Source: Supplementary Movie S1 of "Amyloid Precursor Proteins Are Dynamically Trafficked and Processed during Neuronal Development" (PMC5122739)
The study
The authors examine where APPL, the single insect relative of APP, and its cleavage fragments are located in Manduca and Drosophila neurons, using antibodies, tagged proteins and live imaging.

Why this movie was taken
It is the live-imaging part of the work on cultured neurons. A small cluster of partially dispersed Drosophila CNS neurons, 1 day after plating, expresses double-tagged APPL under the neuronal driver elav-GAL4. No drug or mutant is involved. GFP (green) is on the N-terminal, extracellular end; mRFP (red) is on the C-terminal, intracellular end. Green alone is read as N-terminal fragments, red alone as C-terminal fragments, and both together (yellow here) as full-length protein. Single merged panel showing cell bodies and their processes. No clock or scale bar is printed; the methods give one image every 2 s for cultured neurons, but the figure legend mentions 1 frame/s, so the interval is unsure.

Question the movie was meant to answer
How do the labelled structures carrying each tag, or both, behave over time in the cell bodies and processes?

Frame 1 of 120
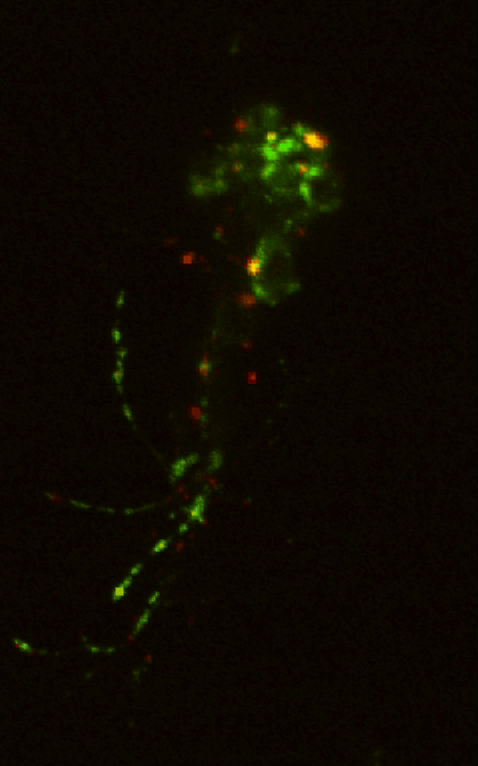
These Drosophila CNS neurons, a day in culture, make APPL, a single-pass membrane protein, and have already sorted its two ends largely into separate compartments. APP-family proteins are known to be made in the ER, mature through the Golgi, and ride vesicles moved along microtubules by kinesin and dynein. Secretases cut them, freeing the ectodomain and leaving a C-terminal stub for further cleavage or degradation. Here GFP follows the N-terminal end and mRFP the C-terminal end, so the movie asks whether full-length protein and fragments travel together or apart.

In the clustered cell bodies, N-terminal GFP fills patches and rims a dark, probably nuclear, space in the lower cell, as expected for ER and Golgi. A few bright spots there carry both tags, consistent with intact APPL, though fragments sharing an organelle would look the same. Fine neurites fan out below the cells, beaded mostly with GFP, so N-terminal fragments probably already populate these processes. mRFP-only puncta are fewer, scattered beside the somata and along the neurite tract; they may hold C-terminal fragments, but acidic endolysosomes can also quench GFP and leave mRFP visible. One frame cannot show which structures are moving.

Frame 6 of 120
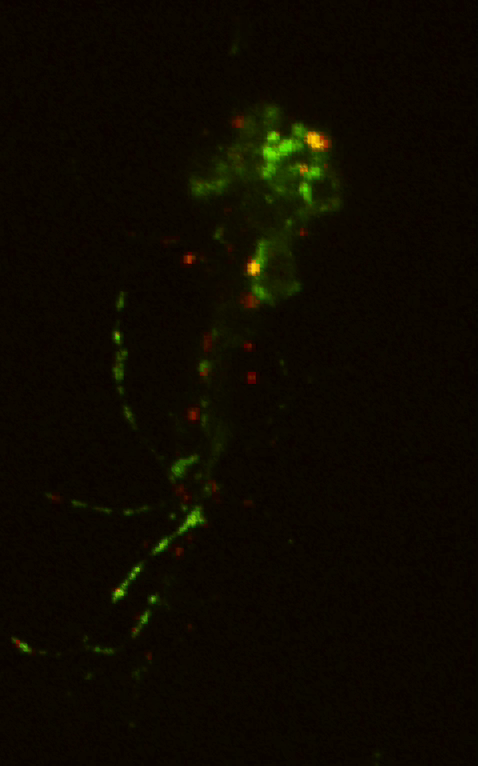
Within these few seconds the neurons keep most of their APPL-bearing compartments in place while a few in the processes rearrange, so the two tags can move independently. On the tract below the somata, an mRFP structure that overlapped a GFP punctum stretches toward the cell bodies and most of it now lies on that side. The GFP punctum stays put and keeps a small mRFP spot at its far edge. This suits a C-terminal-fragment carrier leaving a shared site, perhaps retrograde on dynein, though one short step does not establish sustained transport and some C-terminal label remains behind.

Where the neurites diverge, one of two neighbouring GFP patches fades over successive frames into a faint, elongated haze; its partner persists, so bleaching alone is unlikely. Its contents may have spread along the process or left focus. In the brightest neurite below, GFP beads near the base join into a line while a gap farther out stays open, suggesting local redistribution of N-terminal label.

The large double-tagged spots in the somata barely move, as expected of Golgi or big endosomes, while most other mRFP puncta only jitter, suggesting tethering or confinement.

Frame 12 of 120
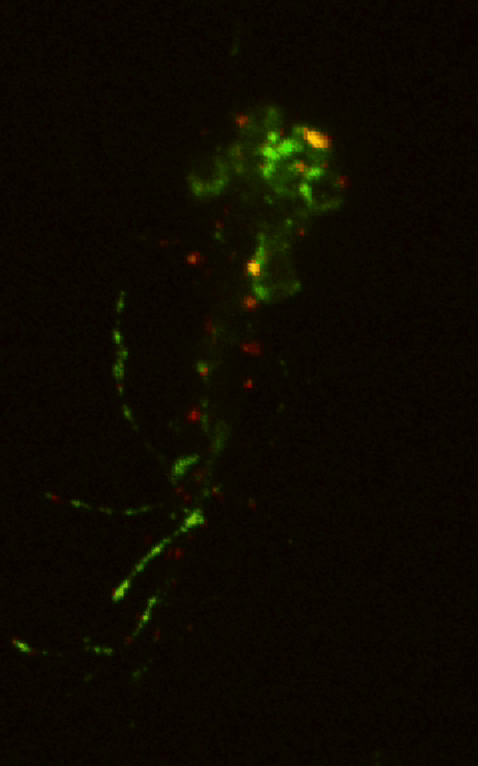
The neurons launch a fast somaward C-terminal carrier while most others only step about. Around frame 8, an mRFP punctum that had been parked on a faint process beyond the thin neurite sets off toward the somata and by the end has covered about half the length of the lower soma, at a fairly steady pace and without visible GFP. Such a smooth run suits dynein, although young Drosophila axons can hold microtubules of mixed polarity (PMC4739764), so direction alone does not name the motor.

On the tract, the mRFP structure creeps further toward the somata and dims, while the GFP punctum it left stays put. Beside the tract, a second mRFP body appears against another punctum, briefly stands apart from it, and then forms one elongated body with it. The total mRFP there rises by about half and the original punctum does not dim, so a carrier arriving, probably from another focal depth, fits better than a dividing endosome. The lower neighbour shifts slightly away from the somata.

In the brightest neurite, GFP-poor gaps change position from frame to frame, then fill by the end, as small N-terminal carriers bunching and separating would do. The bright double-tagged spots in the somata and the large GFP patch where neurites diverge hold position, so the movement is selective rather than whole-cell drift.

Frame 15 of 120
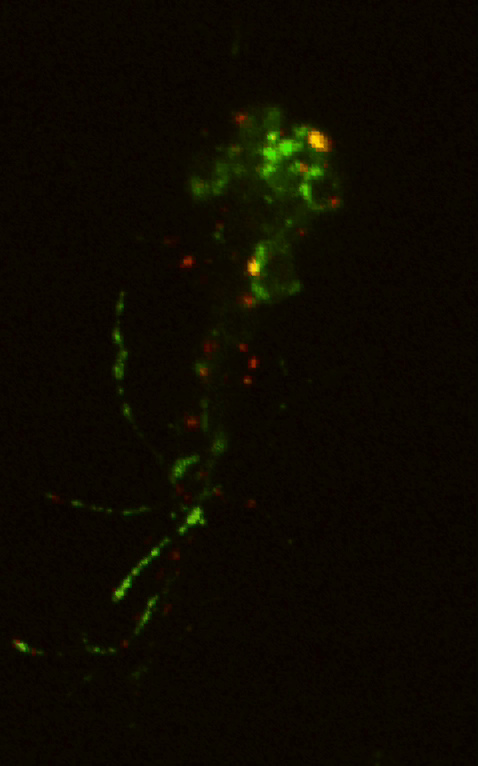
The neurons move C-terminal label in both directions at once. The mRFP carrier on the faint process keeps running toward the somata, one of the few unbroken runs so far, and passes beside the thin neurite. On the tract, by contrast, the mRFP structure that had crept toward the somata turns back over two frames and stops nearer the stationary GFP punctum, so my sustained-retrograde reading of it no longer holds. Reversals like this are typical of cargo carrying both kinesin and dynein, though tethered drift is possible.

Beside the tract, the elongated mRFP body resolves into two compact puncta that stay apart through the last two frames. Each is at least as bright as the single punctum that stood there before the second body appeared, so two carriers that had merely been touching are more likely than fission. In the upper cluster, another mRFP punctum slides along the rim of a soma for two frames, then nearly stops, probably a brief motor-driven run.

The faint GFP haze where neurites diverge gathers again into a compact patch, so its earlier fading was reversible: regrouped carriers or a focus change, not lasting dispersal. A GFP-poor gap also reopens near the base of the brightest neurite. The large double-tagged spots remain anchored.

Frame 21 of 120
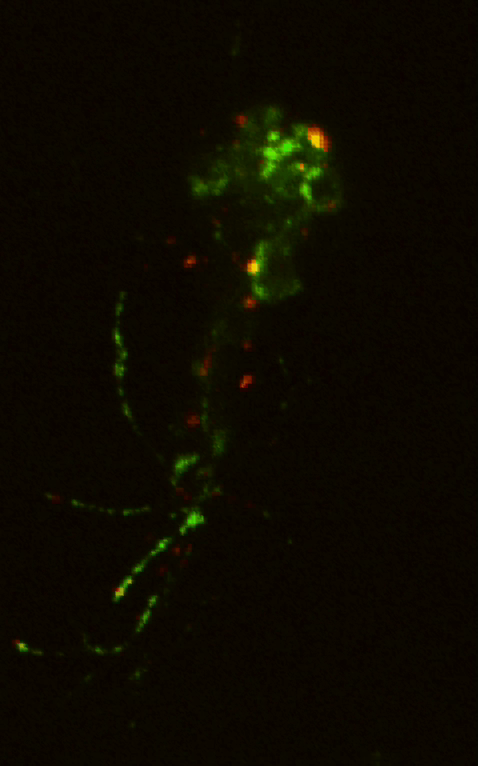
The neurons bring C-terminal carriers together as well as apart. The fast mRFP carrier nearly completes its run, approaching other mRFP puncta beside the base of the brightest neurite. Since it set off it has covered well over one lower-soma length without reversing. Beside the tract, the lower of the two mRFP puncta that had just separated runs away from the somata within about two frames and meets the next punctum, while its former partner stays almost in place. The pair looks like one compact spot, then lengthens again, so docking, a brief fusion or simple overlap below the resolution limit all remain possible. None of these carriers has visible GFP, so this looks like movement of C-terminal fragments, subject to the quenching caveat.

On the tract, the reversing mRFP structure draws out into a thin strand reaching the stationary GFP punctum, perhaps an endosomal tubule or several carriers in line. That GFP punctum itself broadens and loses almost half its peak signal, probably by spreading or leaving focus. The punctum on the soma rim advances once more and vanishes; a fainter one then appears back where the run began and follows the same rim, so this may be a repeatedly used path. At the far end of the brightest neurite, mRFP overlaps GFP intermittently, so that neurite is not purely N-terminal. The large double-tagged spots stay anchored.

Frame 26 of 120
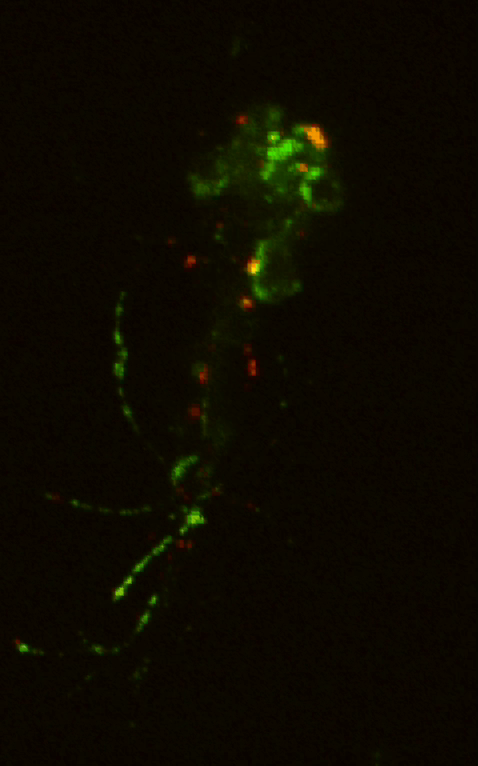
The neurons let C-terminal carriers meet without lasting union. The touching mRFP pair beside the tract separates into two puncta, one shifting toward the somata and the other away. One frame later they meet again, and by the end they form an elongated body closer to the somata. Such quick parting weakens the case for complete fusion. Transient docking or two carriers passing on neighbouring microtubules fits better, though a stretching endosome briefly thinned below detection could look similar.

The fast carrier's run ends beside the base of the brightest neurite, where it comes to rest next to an mRFP punctum already there and the two stand as a close pair. On the tract, the thin mRFP strand shortens into a compact punctum against the faded GFP one, as a retracting tubule or regrouping carriers would. The next mRFP punctum along moves slightly toward the somata. Just below the lower soma, an mRFP punctum that carried weak GFP gains more at its centre while its mRFP brightens too, so sharper focus may explain part of this; new full-length APPL cannot be inferred. A GFP patch where neurites diverge fades again, while the large double-tagged spots stay anchored.

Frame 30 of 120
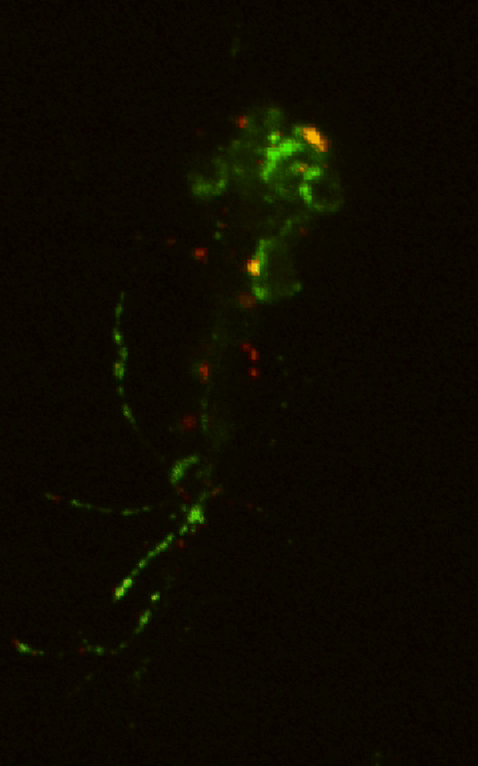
The neurons again remodel C-terminal carriers without lasting union. Beside the tract, the elongated mRFP body first stretches into a thin strand. One part then joins the small punctum nearer the somata in a bent body while the rest stays behind, and by the end three lobes are distinct. An endosome pulled into a tubule and divided would look like this, as would several unresolved carriers separating.

Just below the lower soma, the mRFP punctum broadens and dims sharply, and its GFP falls with it. Loss of both tags together points to the organelle leaving focus more than to N-terminal label parting from C-terminal label. The lower mRFP punctum on the tract reverses its last step and moves away from the somata, dimming, whereas the one beside the cluster jumps toward the lower soma in the last frame, so no common direction emerges. In the thin neurite, a faint GFP bead keeps drifting toward the somata, a slow N-terminal carrier moving one way at least for now. The brightest neurite becomes beaded again, while the large double-tagged spots stay anchored.

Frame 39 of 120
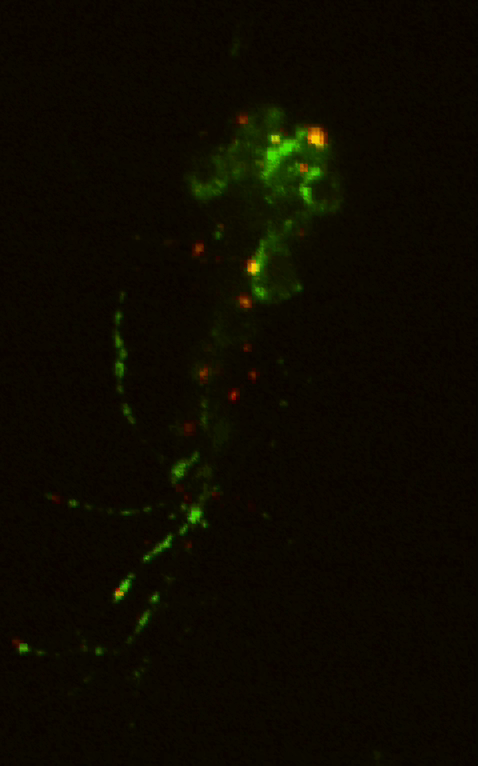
The neurons hand C-terminal label between neighbouring carriers, or let the carriers pass each other, and then send one off along the process. Beside the tract, the middle of the three mRFP lobes moves away from the somata and meets the lowest, leaving the upper as a dim, nearly stationary punctum. The pair looks like one compact body for a few frames, lengthens sideways, then splits. One part runs farther from the somata and toward the tract while the other stays near the meeting place. Which carrier left cannot be told, so partner exchange, passing and fission all remain possible.

Just below the lower soma, the mRFP punctum becomes compact and bright again in place, so its earlier fading was reversible and probably a focus change. On the tract, another mRFP body stretches and then compacts.

In the brightest neurite, a GFP-poor gap opens before the far end, where mRFP again overlaps GFP. The large double-tagged spot in the upper cluster becomes more compact without leaving its place, so the organelle or cluster can reshape while anchored.

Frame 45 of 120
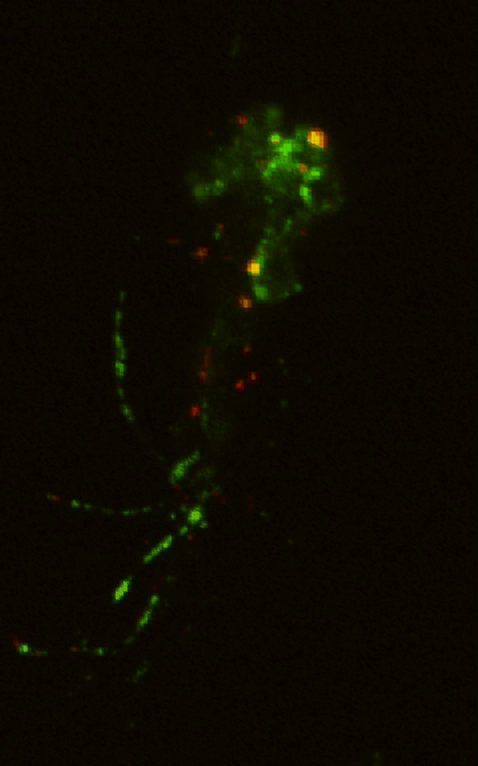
The neurons reverse a C-terminal carrier in mid-run. The mRFP punctum that had left its partner beside the tract travels away from the somata for two frames, pauses, then returns over the next three, fastest midway, and ends beside the punctum it left without visibly merging. Turning back after a pause, nearly along the same path, fits one endosome whose kinesin and dynein alternate in control, better than random drift.

On the tract, the lower mRFP punctum steps toward the somata, becomes compact and then nearly stops, while the one above stretches somaward into a strand, as it did before. The GFP at that upper site, already weakened, sinks close to background, so N-terminal label leaves the site, leaves focus or is quenched while C-terminal label remains there. Just below the lower soma, GFP on the mRFP punctum rises while its mRFP changes little, so here N-terminal label is probably gained or de-quenched rather than merely refocused.

At the far end of the brightest neurite, mRFP fades and the GFP-poor gap persists. In the thin neurite below it, faint mRFP spots persist between GFP beads, so C-terminal carriers probably occupy this process too. The double-tagged spots stay anchored.

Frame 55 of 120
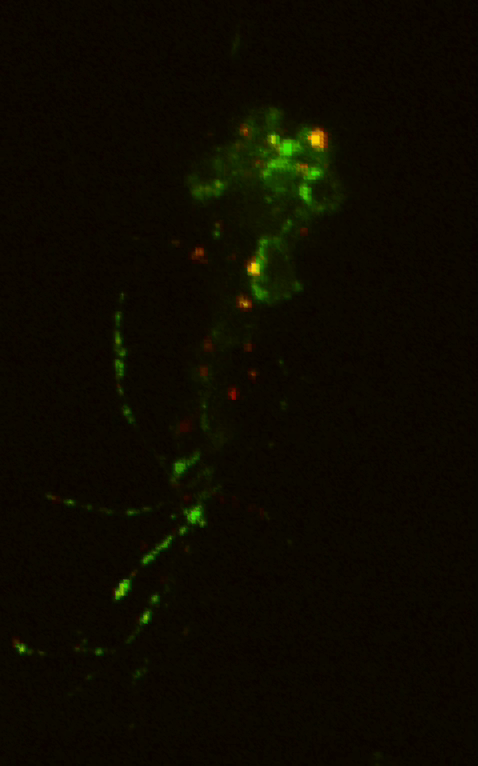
The neurons move C-terminal carriers in brief bursts separated by long pauses. Beside the tract, the mRFP punctum that had just returned makes a second short run away from the somata, within about one frame, then mostly jitters while its two neighbours stay put. Stopping after such a quick step suggests motor detachment or tethering. On the tract, the mRFP strand gives way to two separate puncta, as expected if a tubule thinned and broke or a chain of carriers parted. The lowest mRFP punctum drifts away from the somata as it broadens and dims, perhaps leaving focus.

Beside the cluster, one mRFP body briefly puts out a small lobe, then becomes compact again, more like a tubule retracting or a carrier touching than completed fission. Just below the lower soma, GFP now stays with the mRFP punctum, so this contact outlasts the earlier ones. The brightest neurite's GFP-poor gap narrows with new beads, while mRFP reappears at its far end. The large double-tagged spots remain anchored.

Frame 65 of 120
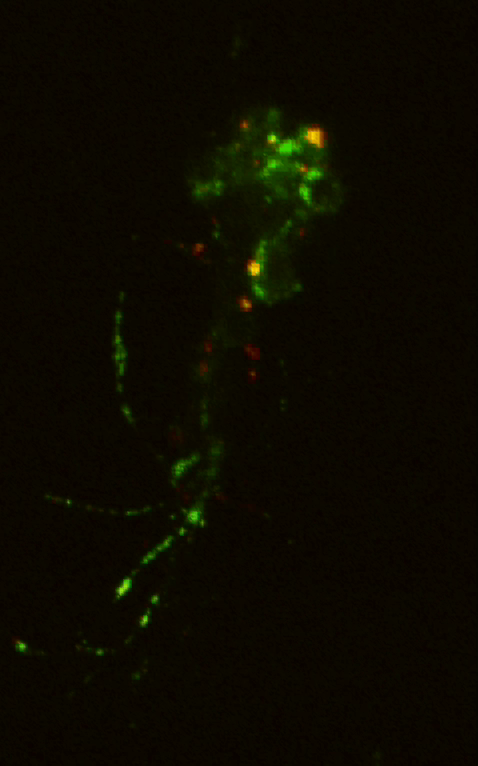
The neurons send the shuttling C-terminal carrier beside the tract back toward the cell bodies, its clearest directed run so far, though less than half as long as the early run along the faint process. The mobile mRFP punctum first slips a little farther away from the somata, lingers, then turns and accelerates somaward. It draws level with its middle neighbour, and two frames later the middle position holds one punctum while the upper one is larger and two-lobed. The simplest reading is that the carrier passed one neighbour and reached the next, probably on dynein, though a swap at the meeting point would look the same. The mRFP there dims on arrival, so the carrier may also have moved out of focus. No visible GFP travels with it.

On the tract, the lower mRFP punctum of the recently separated pair approaches the upper, then backs off, another contact without union. Just below the lower soma, GFP still accompanies the mRFP punctum, so shared residence in one compartment becomes more likely than chance overlap. Where neurites diverge, faint GFP label gathers again beside the persistent patch, and the large double-tagged spots stay anchored.

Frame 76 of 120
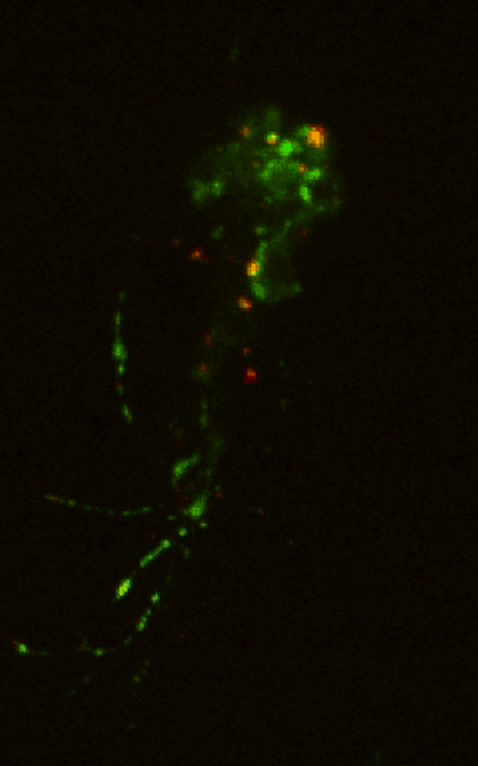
The neurons split the paired C-terminal carriers again and send one outward, so the somaward run noted earlier was one leg of a shuttle. Beside the tract, the two-lobed mRFP body holds for several frames. One lobe then slips away from the somata and within a few frames reaches the next punctum, which becomes larger and brighter. The small upper punctum stays behind, where one has stood since the start, so the mobile carrier probably left it as it came. That suits a brief kinesin-driven run ending in docking or overlap; content mixing cannot be shown.

On the tract near the branching neurites, a faint mRFP haze moves a short way toward the somata as it sharpens into a punctum, then returns along the same course and fades. This is another out-and-back shuttle, probably along a process that slopes through the focal plane. At the site above, GFP brightens for a few frames and weakens again, so N-terminal label there comes and goes.

The fainter GFP patch where neurites diverge brightens, draws out along the tract and fades by the end, while its neighbour persists. In the separate neurite, GFP gathers into a central swelling. GFP remains with the mRFP punctum below the lower soma, further supporting a shared compartment, and the large double-tagged spots stay anchored.

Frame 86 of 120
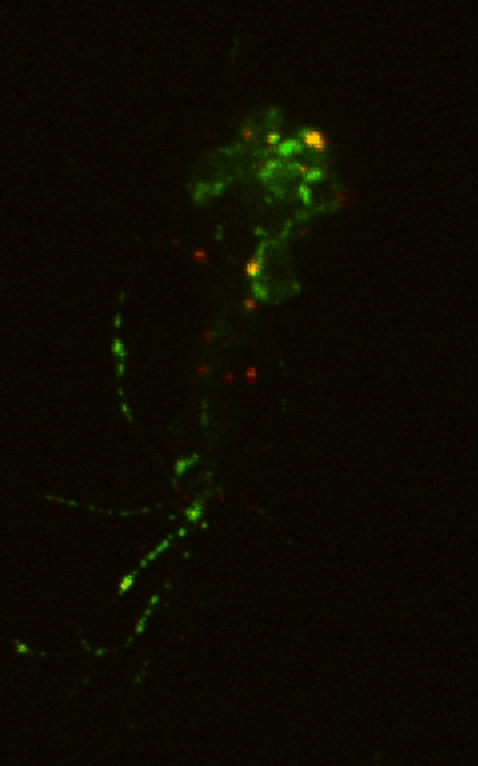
The neurons mobilise a C-terminal carrier that had hardly moved since the start, sending it outward past a larger one. Beside the tract, the small upper mRFP punctum waits, then steps away from the somata within about two frames, slows, and nearly stops level with its neighbour on the tract side. The larger punctum stays put, so the small carrier moves independently, probably on a motor that soon detaches or is opposed. Its long stillness was therefore reversible tethering.

On the tract, the weak GFP that had returned fades again while mRFP persists at its place. A focus change alone fits poorly; GFP loss, quenching or departure of an N-terminal carrier are all possible. Between the upper cluster and lower soma, a GFP structure stretches into a curved, beaded strand and then compacts, as a retracting tubule or carriers briefly in line would.

In the brightest neurite, the GFP swelling at the far end draws back a little toward the somata, which with new beads narrows the gap before it. The neurite tip may be shortening or its label shifting inward. GFP still accompanies the mRFP punctum below the lower soma as both tags dim together, probably from focus, while the large double-tagged spots remain anchored.

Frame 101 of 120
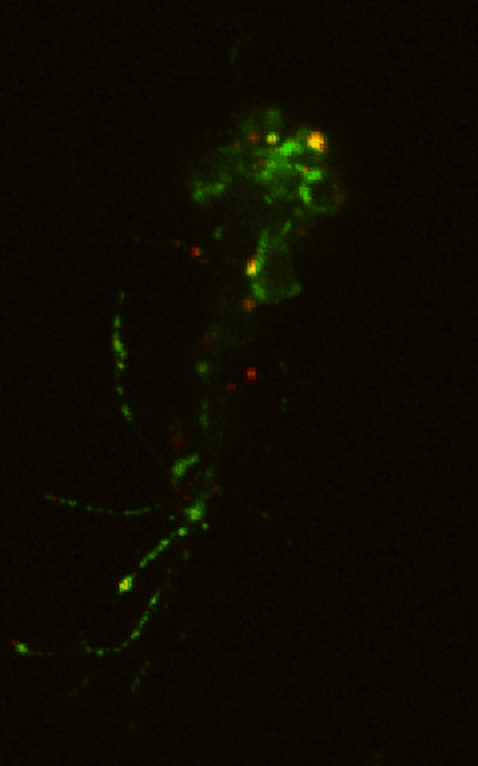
The neurons again restore N-terminal label at the unstable tract site, while mRFP there weakens. GFP begins to return within a few frames and stays as a compact punctum, stronger than during its brief earlier recovery, so permanent removal is unlikely. A new N-terminal carrier arriving, relief from acid quenching or a focus shift could each explain this.

In the thin neurite below the brightest one, separate GFP beads spread gradually into a nearly continuous curved line, bridging the gap toward the bend. One bead splits from its cluster and drifts outward, so part of this spreading is slow N-terminal transport away from the somata rather than random dispersal. In the brightest neurite, the far swelling stays in its drawn-back position.

Beside the tract, the small mRFP carrier waits, steps farther from the somata within a few frames, then stops, while its larger neighbour stays put: another short run and pause. On the rim of the upper cluster, an mRFP body becomes sharp for about a frame and blurs again, probably passing through focus. The mRFP body next to the cluster briefly stretches away from the lower soma and then compacts slightly farther out, like a carrier pulled along by a tubule. The large double-tagged spots remain anchored.

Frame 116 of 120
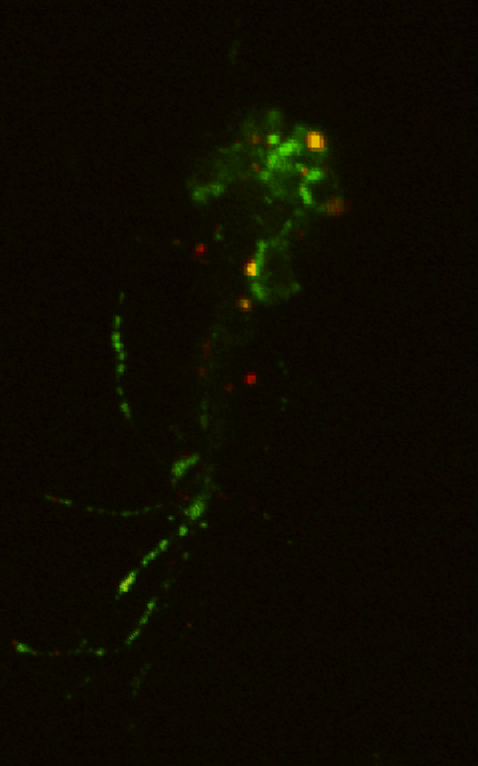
The neurons send a C-terminal carrier outward along the thin neurite. From beside the GFP beads at the bend, an mRFP punctum leaves about a third of the way into this interval, crosses the GFP-poor stretch away from the somata in about seven frames, then pauses short of the bright far end. No GFP travels with it, so this is the clearest outward movement of C-terminal label alone, probably on kinesin.

At the unstable tract site, GFP holds for several frames, then fades within about two as an mRFP spot appears beside it. Quenching alone would not make mRFP appear, so N- and C-terminal carriers probably visit or leave this site separately, though focus could contribute.

On the rim of the upper cluster, an mRFP body brightens abruptly, shifts along the rim and stretches inward while gaining GFP. It then compacts, broadens and dims, probably an endosome that put out a short tubule or touched a GFP-bearing carrier before leaving focus. Just below the lower soma, the mRFP punctum regains stronger GFP within a few frames and keeps it, supporting a shared compartment with variable N-terminal signal.

The nearly continuous GFP line in the thin neurite breaks again near the bend, so that spreading was temporary. Beside the tract, the two mRFP carriers mostly pause, while the large double-tagged spots stay anchored.

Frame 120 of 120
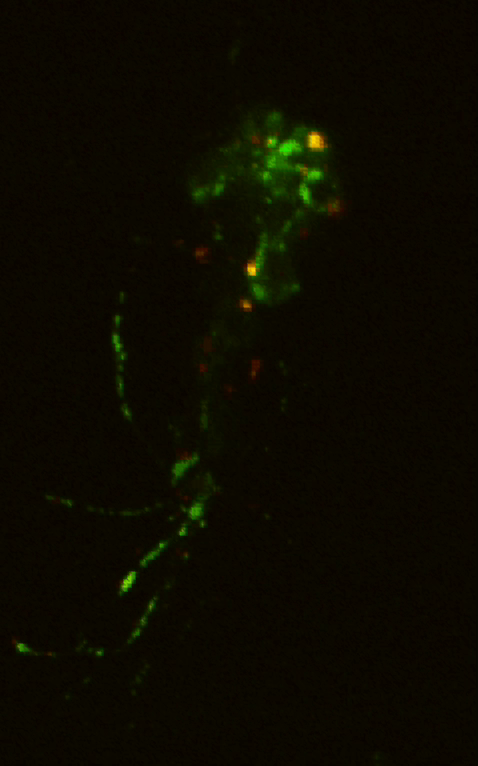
The neurons finally mobilise the larger C-terminal carrier that had paused beside the tract. It creeps toward the somata in small steps from frame to frame and draws out along its path, ending as a dim, two-lobed body, while its smaller neighbour stays put. This body formed when two puncta met, so the same two may now be parting after an unusually long contact. Dynein pulling a single endosome into a tubule would look similar.

In the thin neurite, the mRFP carrier that had paused inches farther out and ends overlapping a faint GFP bead, a meeting of the two labels in the process whose outcome is not shown. Beside the cluster, the compact mRFP punctum shifts slightly away from it in the first frame, then broadens and dims, probably leaving focus.

GFP stays with the mRFP punctum below the lower soma, and the large double-tagged spots remain anchored. Over the whole movie, anchored double-tagged compartments thus coexist with separately moving carriers of each tag. That supports separate trafficking of APPL fragments, but does not show where cleavage occurs.

